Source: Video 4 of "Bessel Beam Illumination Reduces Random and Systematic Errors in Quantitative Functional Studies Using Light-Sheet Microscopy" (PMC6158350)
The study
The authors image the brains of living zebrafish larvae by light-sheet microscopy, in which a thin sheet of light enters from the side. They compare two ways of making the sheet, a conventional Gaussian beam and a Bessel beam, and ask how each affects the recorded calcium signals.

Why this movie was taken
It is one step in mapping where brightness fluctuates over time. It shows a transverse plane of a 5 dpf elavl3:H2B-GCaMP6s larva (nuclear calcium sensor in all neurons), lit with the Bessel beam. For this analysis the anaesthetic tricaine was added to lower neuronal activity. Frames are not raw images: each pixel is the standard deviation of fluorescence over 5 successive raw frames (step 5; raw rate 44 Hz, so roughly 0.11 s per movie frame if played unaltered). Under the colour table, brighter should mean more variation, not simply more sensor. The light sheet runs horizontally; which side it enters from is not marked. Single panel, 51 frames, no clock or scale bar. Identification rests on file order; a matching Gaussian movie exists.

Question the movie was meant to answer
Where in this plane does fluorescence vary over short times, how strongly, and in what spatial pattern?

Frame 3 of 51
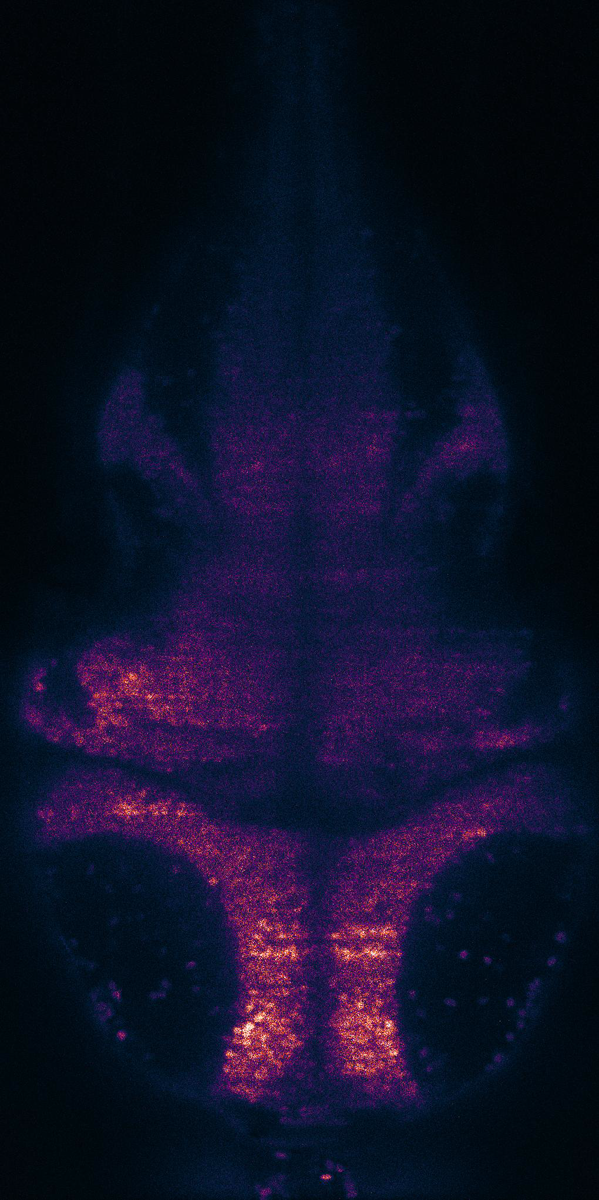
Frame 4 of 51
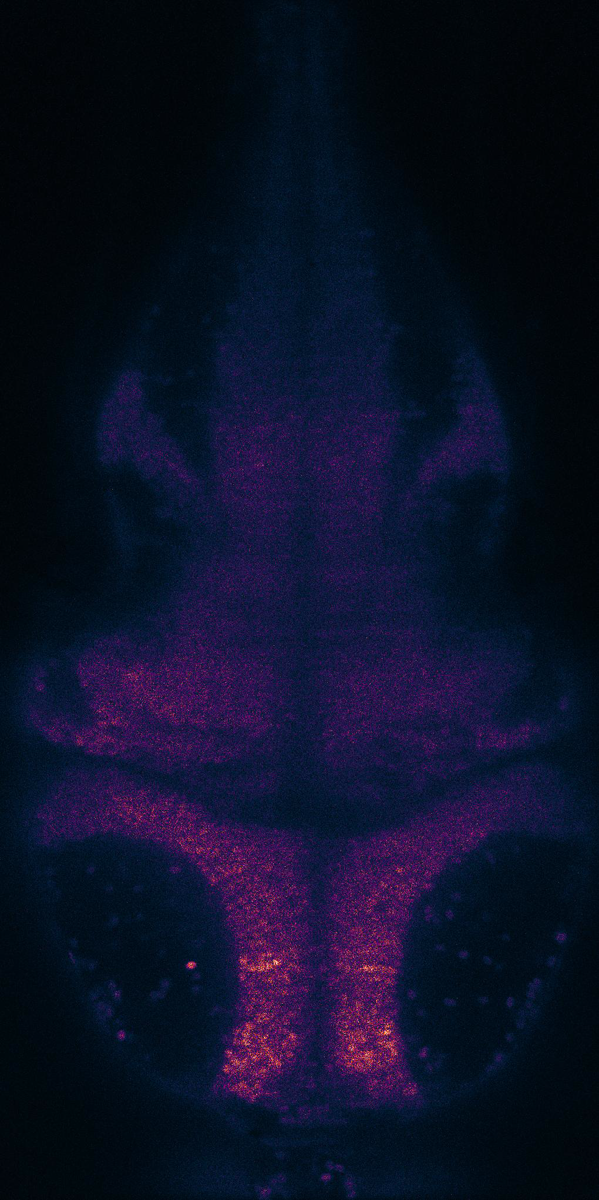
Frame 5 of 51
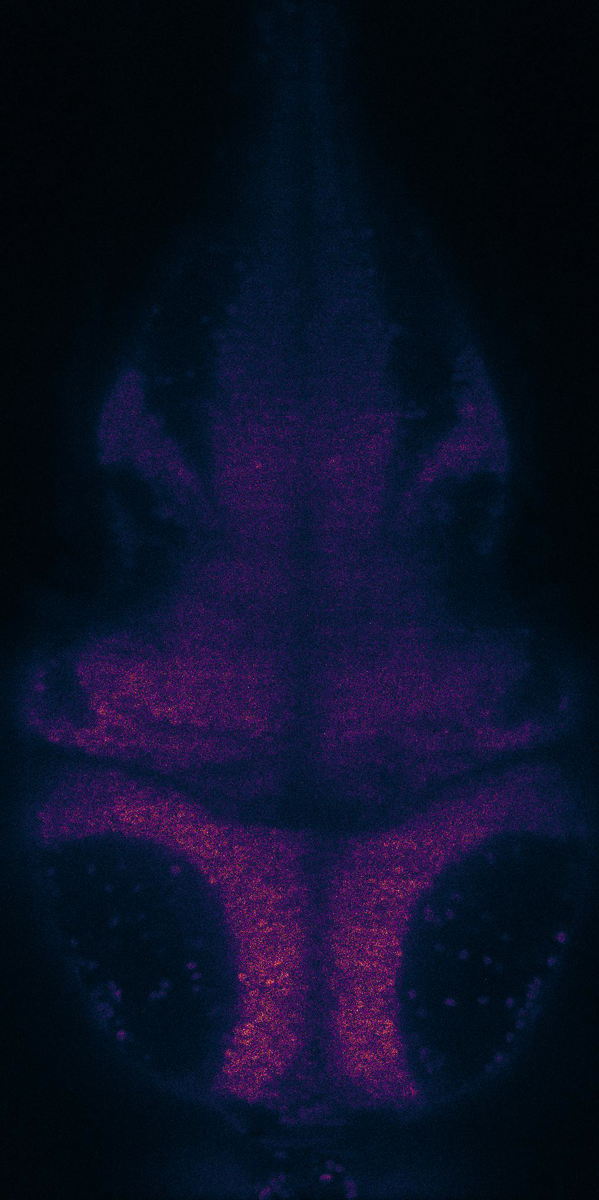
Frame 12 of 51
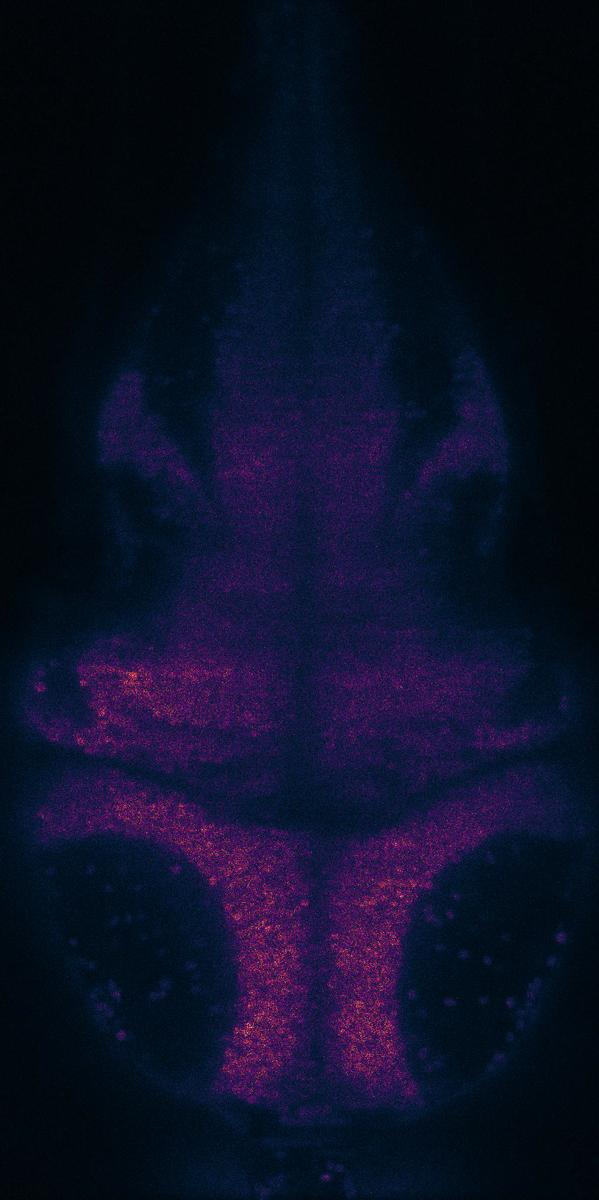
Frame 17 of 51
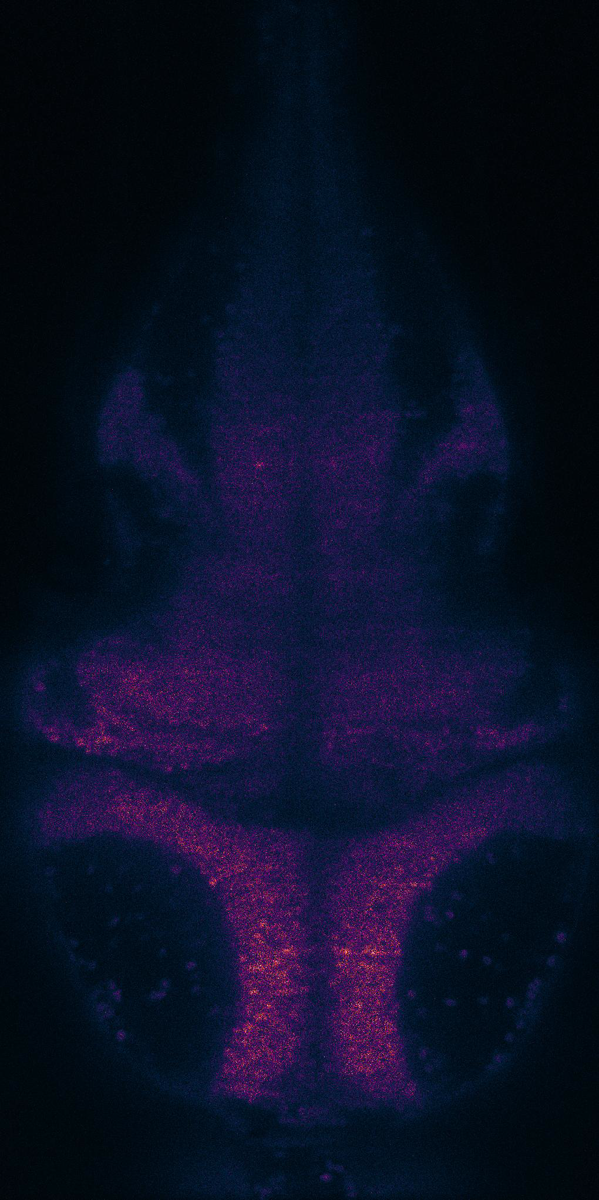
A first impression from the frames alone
Thin rows of tectal nuclei fluctuate in step with small bodies, probably blood cells, moving forward along the tectal edge. Frames: rows a nucleus or two thick, aligned with the light-sheet axis and often continued across the midline, flare for one or two maps (3, 4, 11, 18, 45, 47) and then vanish. Slanted or beaded streaks lie at the tectal edge at nearly the same level, most clearly in 47. Earlier notes on the raw recording give six passages in which the body reaches this level as the rows and neuron change. Established: nuclear GCaMP is too slow to rise and clear in about 0.1 s. Inference: each cell acts as a moving lens or obstacle that redirects the beam, so circulation writes a false activity-like signal onto neurons, correlated across hemispheres even with a Bessel beam.

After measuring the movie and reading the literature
Passing blood cells fake flickers in fish neurons
Thin rows of nerve cells in the fish's visual brain seem to flicker because small bodies, probably blood cells, drift along the lit edge of the brain and disturb the light sheet, an artefact the authors themselves report and find weaker, though not gone, with the Bessel beam.

The reader saw thin rows of tectal nuclei flare in step with bodies sliding along the tectal edge, and proposed that blood cells write a false signal by redirecting the light sheet. The rows are real and the optical account is well supported, but a one-to-one link to visible bodies is not shown under Bessel light.

Map m begins at Bessel raw frame 5m+35. The beaded streak in map 47 is one body caught in successive exposures. Rows agree across the midline (r 0.37; shuffled about 0) and are stronger in the 22 maps with a tracked body in range than in the other 26 (p=0.028). In the raw recording the bands travel at the bodies' own speed in 7 of 7 passages, within a factor 1.25. Pooled over passages, the body-centred pattern exceeds 300 shifted controls.

Against this, only 1 of 7 Bessel passages is significant singly, and the isolated neuron peaks with a tracked body in 6 of 14 cases, no better than chance (p=0.17). Four of 11 strong-row maps have no tracked body or one 17-22 pixels away. Unseen bodies could explain this, but that is inference.

The Gaussian recording of the same larva is clearer: 6 of 10 neuron peaks meet a tracked body, more than in any of 266 shifts, though only 3 of 6 passages are significant singly. Averaged, visible bodies throw a bright core with dark flanks, and the neuron swings from -34% to +121%. Sliding bands, tricaine and a slow nuclear sensor argue against activity.

Frame 3 also contains a dim band sweeping front-ward in about eight raw frames without tissue shift, so its broad glow is not from blood.

The paper states that red blood cells absorb or scatter the sheet, that flicker correlates neurons along the light axis, and that Bessel light reduces noise from about 20% to 4%. Figure 3c marks this vessel and these rows; S3 and S4 show residual Bessel flicker and a shadow schematic. Panier and colleagues described such bands in 2013, and a 2019 paper warned of mistaking them for activity.

One lead I did not find written: in the Gaussian movie 6 of 6 visible passages remove net light, while 2 of 2 unseen ones add it. It is post hoc, biased by path selection, and from one fish.

Erythrocyte identity, the lens mechanism and causation were not tested. The finding is an already reported artefact.

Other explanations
Real synchronous neural activity: about 3%. Against: bands slide across neurons at body speed, tricaine, slow nuclear GCaMP6s (established). A calcium-insensitive marker, the direct test, is missing.
Laser, galvo or shutter instability: about 3% for the rows, since it should not move at body speed; about 60% for the frame-3 sweep (inferred).
Tissue motion: about 1%; tectal shift at most 0.05 px Bessel and 0.10 px Gaussian, sampled every third frame.
Photon noise alone: about 1%.
Within the optical account, shadow only with no focusing: unlikely for Gaussian, where rows and neuron brighten as well as dim; open for Bessel rows.

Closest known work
Nearest: PMC6158350 (source; opened): same effect, cause and data; speaks of absorption and scattering. What is left as new is only the Gaussian bright-core profile and its possible sign change for unseen bodies.
PMC3620503 (Panier 2013; opened in passages): rapid correlated fluctuations in narrow bands parallel to illumination, probably from haemoglobin in blood cells on the exposed face; called thin shadows.
PMC6376877 (2019; opened in passages): wobbling stripes, probably from blood flow, that can be mistaken for brain activity.
PMC6396502 (corrigendum; opened): author and address changes only.

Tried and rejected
Row-by-row match to visible Bessel bodies: not upheld singly (1 of 7; neuron 6 of 14, p=0.17). Frame 3 as a pure blood-cell event: rejected. Rows as pure shadows: rejected for Gaussian. Left-right correlation alone as proof: insufficient, because lower rows also give 0.78 Bessel and 0.91 Gaussian from frame-wide changes. Stable bright core in Bessel: not found. Literature search for erythrocyte microlensing: nothing relevant.

